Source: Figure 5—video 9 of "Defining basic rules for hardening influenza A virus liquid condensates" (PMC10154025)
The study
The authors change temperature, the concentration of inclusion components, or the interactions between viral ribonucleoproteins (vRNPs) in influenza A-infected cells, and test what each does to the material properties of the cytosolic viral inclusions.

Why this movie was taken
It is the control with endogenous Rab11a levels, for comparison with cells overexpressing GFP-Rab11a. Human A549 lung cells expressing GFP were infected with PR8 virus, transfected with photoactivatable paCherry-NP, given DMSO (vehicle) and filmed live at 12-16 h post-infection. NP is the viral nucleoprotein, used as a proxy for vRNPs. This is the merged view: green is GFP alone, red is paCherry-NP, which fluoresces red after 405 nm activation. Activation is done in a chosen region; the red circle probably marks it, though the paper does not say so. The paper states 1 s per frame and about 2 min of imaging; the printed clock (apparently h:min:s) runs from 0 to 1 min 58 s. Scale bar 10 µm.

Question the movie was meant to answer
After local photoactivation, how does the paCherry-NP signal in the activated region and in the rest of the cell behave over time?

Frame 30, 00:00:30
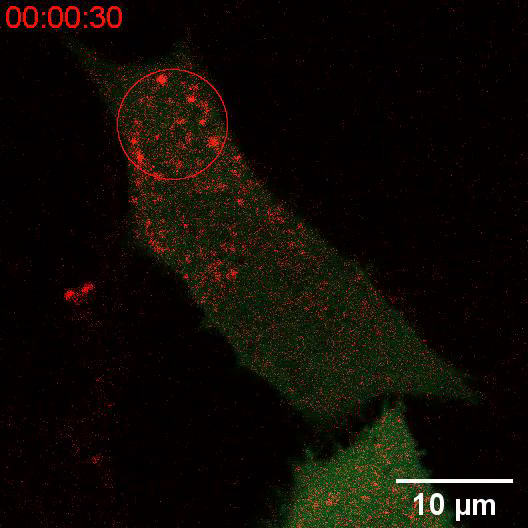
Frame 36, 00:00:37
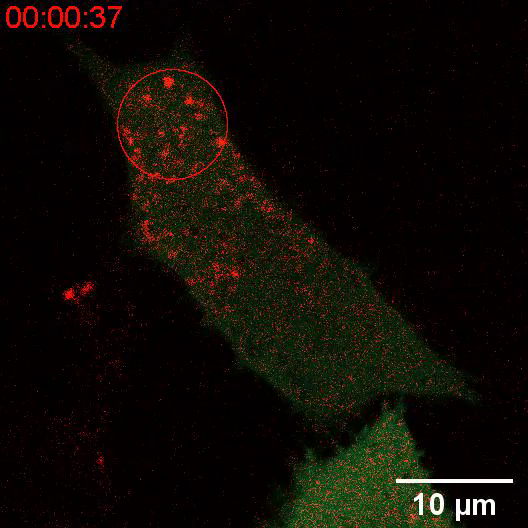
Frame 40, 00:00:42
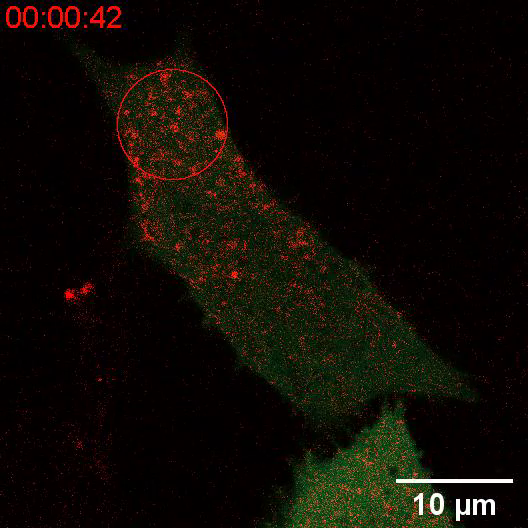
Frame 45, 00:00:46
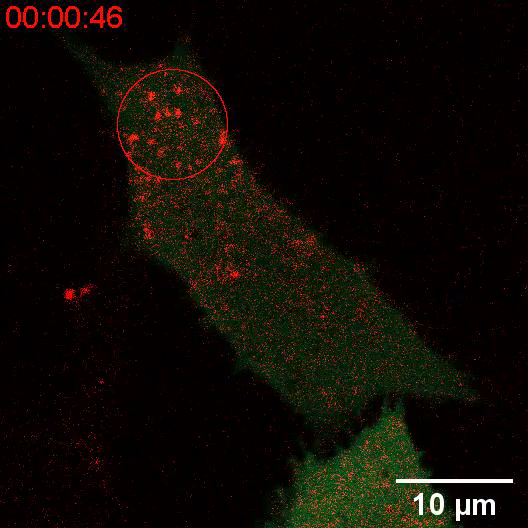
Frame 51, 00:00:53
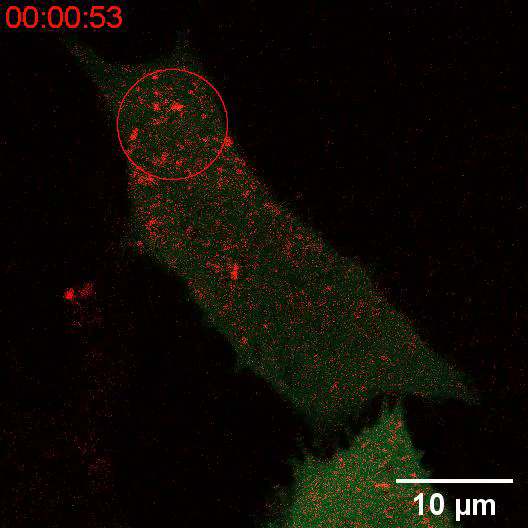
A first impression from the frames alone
The exported inclusion settles where a small punctum already sat half a minute earlier, suggesting a fixed docking site. Seen in the sheets: a small spot holds its place about 1.5-2 µm along the margin from the edge inclusion at 29-38 s (frames 29-38), and faint signal recurs there at 46 and 56-59 s. After the inclusion leaves the circle (63-66 s), its later resting place (77-81, 100-103, 106-115 s) is about the same point by eye. The notes describe the early spot and the later reversals separately and do not link them. Inference: the inclusion may hop between discrete sites (ER exit sites, ER junctions, cortical microtubule ends) rather than being tethered at one point. Chance is possible, since this margin is speckled and positions come from reduced images.

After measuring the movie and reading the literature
Departing viral droplet pauses at a previously used spot
In one cell, one flu-virus droplet that left the light-activated zone paused where a smaller droplet had sat until about ten seconds earlier, but it also wandered back and forth past that point, so this single coincidence does not show a fixed docking site.

Influenza vRNP inclusions move, fuse and split. The reader noticed that an inclusion leaving the photoactivated circle seemed to settle where a smaller punctum had sat, and proposed a fixed docking site. The two tests that would show such a site, a landmark marker and many independent exits, cannot be run here. The tests that could be run did not favour it.

The coincidence itself is real: one event, one inclusion, one cell. A small punctum appears just outside the circle at frame 27 and stays to frame 57, stable to about 0.17 µm. The site then falls to cytoplasmic background for three unique frames, about 5 s, in unfiltered data too. A bright object occupies it at frames 66-81, mean position 0.04 µm away. That closeness is partly selection: with free choice of window, any early spot within -0.5 to +0.2 µm along the edge would match to 0.20 µm.

The place is not shown to be special. The kymograph shows sliding, overshoot and return. At frames 82-93 the object sits 0.68 µm back, and later returns to within 0.25 µm. It spends as much time or more at points up to 0.6 µm behind the site, and one cluster under a confined-motion null describes its positions. With 31 time points this cannot exclude discrete stops.

Identity is uncertain. As the punctum goes, signal in the lower neighbouring region doubles; at frames 64-69 a bridge forms and the neighbour fades. I infer fission and fusion along one line. Unlabelled residents cannot be seen.

Across the cell, 10 of 40 late maxima match early ones against 6% expected, but only two of the ten had a gap of six or more unique frames. Re-occupancy of vacated spots exceeds controls here and in the Rab11a-overexpressing cell; in the Figure 6 cell only at the looser threshold, in Figure 5 video 1 not detectably, and the strictest detector found no clear excess here. In this movie it falls smoothly over about 1 µm, as a returning particle would give; in the Figure 6 cell it is narrower, which favours sites.

The source paper plots region-wide decay and bulk trajectories, not revisits. Sec16-marked ER exit sites were already described as docking platforms with constant flux; sliding on the ER, stalled foci and two-way microtubule runs are also known. What is left is one unmarked coincidence.

Verdict: observation confirmed (n=1); docking site undecided, about 17%; cause untested.

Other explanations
1. Fixed docking site such as an ER exit site (about 17%). For: the match and gap; 10 of 40 late maxima lie within 0.35 µm of early ones, against 6% (0-15%) for shifted ones; 8 of 40 and 6 of 40 with other time windows, the last hardly above the null's upper limit of 16%. But only 2 of those 10 had a gap of 6 or more unique frames, and this site itself matched at 0.32 µm with a gap of 2, so most is persistence, not reuse. Vacated spots re-occupied 0.166 vs 0.096 in the main movie (72 events, CI of difference 0.029-0.116), although the first, stricter detector showed no excess (0.134, CI 0.059-0.230, vs 0.092; 24 events). Against: tests (a) and (b); main-movie re-occupancy falls smoothly with distance (0.156 at 0, 0.129 at 0.35, 0.101 at 0.7, 0.078 at 1.8 µm; 240 events).
2. Unlabelled resident inclusion at the site that fuses with the arrival (about 12%). Only the circle was activated. In Figure 6 video 5 photoactivated NP outside the circle matches cherry-NP at the same time (r about 0.8) and before activation (0.48-0.62), but pre-activation green already correlates 0.64-0.71, so bleed-through prevents a conclusion.
3. The punctum dipped out of focus and came back (about 5%); a single optical plane cannot exclude this.
4. Drift, ring or noise artefact (about 1%): drift 0.55 px or less, ring masked, spot persists 30 s.

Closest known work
Nearest: PMC6456594 (opened). Live Sec16 imaging 'indicated that these sites serve as docking platforms for vRNP accumulation', with constant flux and frequent fission and fusion; nocodazole greatly reduces fusion/fission. Same: docking at discrete sites, same virus. Left as new: one inclusion stopping where another was last seen seconds earlier, n=1, without a site marker.
PMC10695400 (opened in passages): inclusions slide on the ER, make on/off contacts, fuse and split, and Rab11a endosomes hop on and off microtubules with mostly confined motion. Differs: no revisit statistic in passages read.
PMC6946661 (opened in passages): Rab11A foci 'merge into or split from already-stalled foci'; infection increases arrest. Differs: the stalled focus is still present.
PMC3120830 (opened in passages): vRNPs pause and move in both directions along microtubules. Differs: no site reuse in passages read.
PMC9262236 (not opened; search result only): RSV RNPs on Rab11/microtubules.

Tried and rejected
Early/late correlation along the margin: 0.22 at zero shift, peak 0.58 at +0.35 µm, side peak 0.51 at -4.2 µm; uninformative. First automatic track lost the object at frames 64-73; replaced by a box-restricted track. Two earlier revisit detectors missed the visible site, so their results count less; the relaxed one finds it. Requiring an 8-frame vacancy removes the site, because its gap was about 5 s; the main-movie excess then shrinks (0.112 at zero, 0.097 at 4 px, 0.052 at 20 px). Mean GFP at the site is unremarkable (33.8; 30.7-32.6 at ±0.5 µm), so no visible landmark.

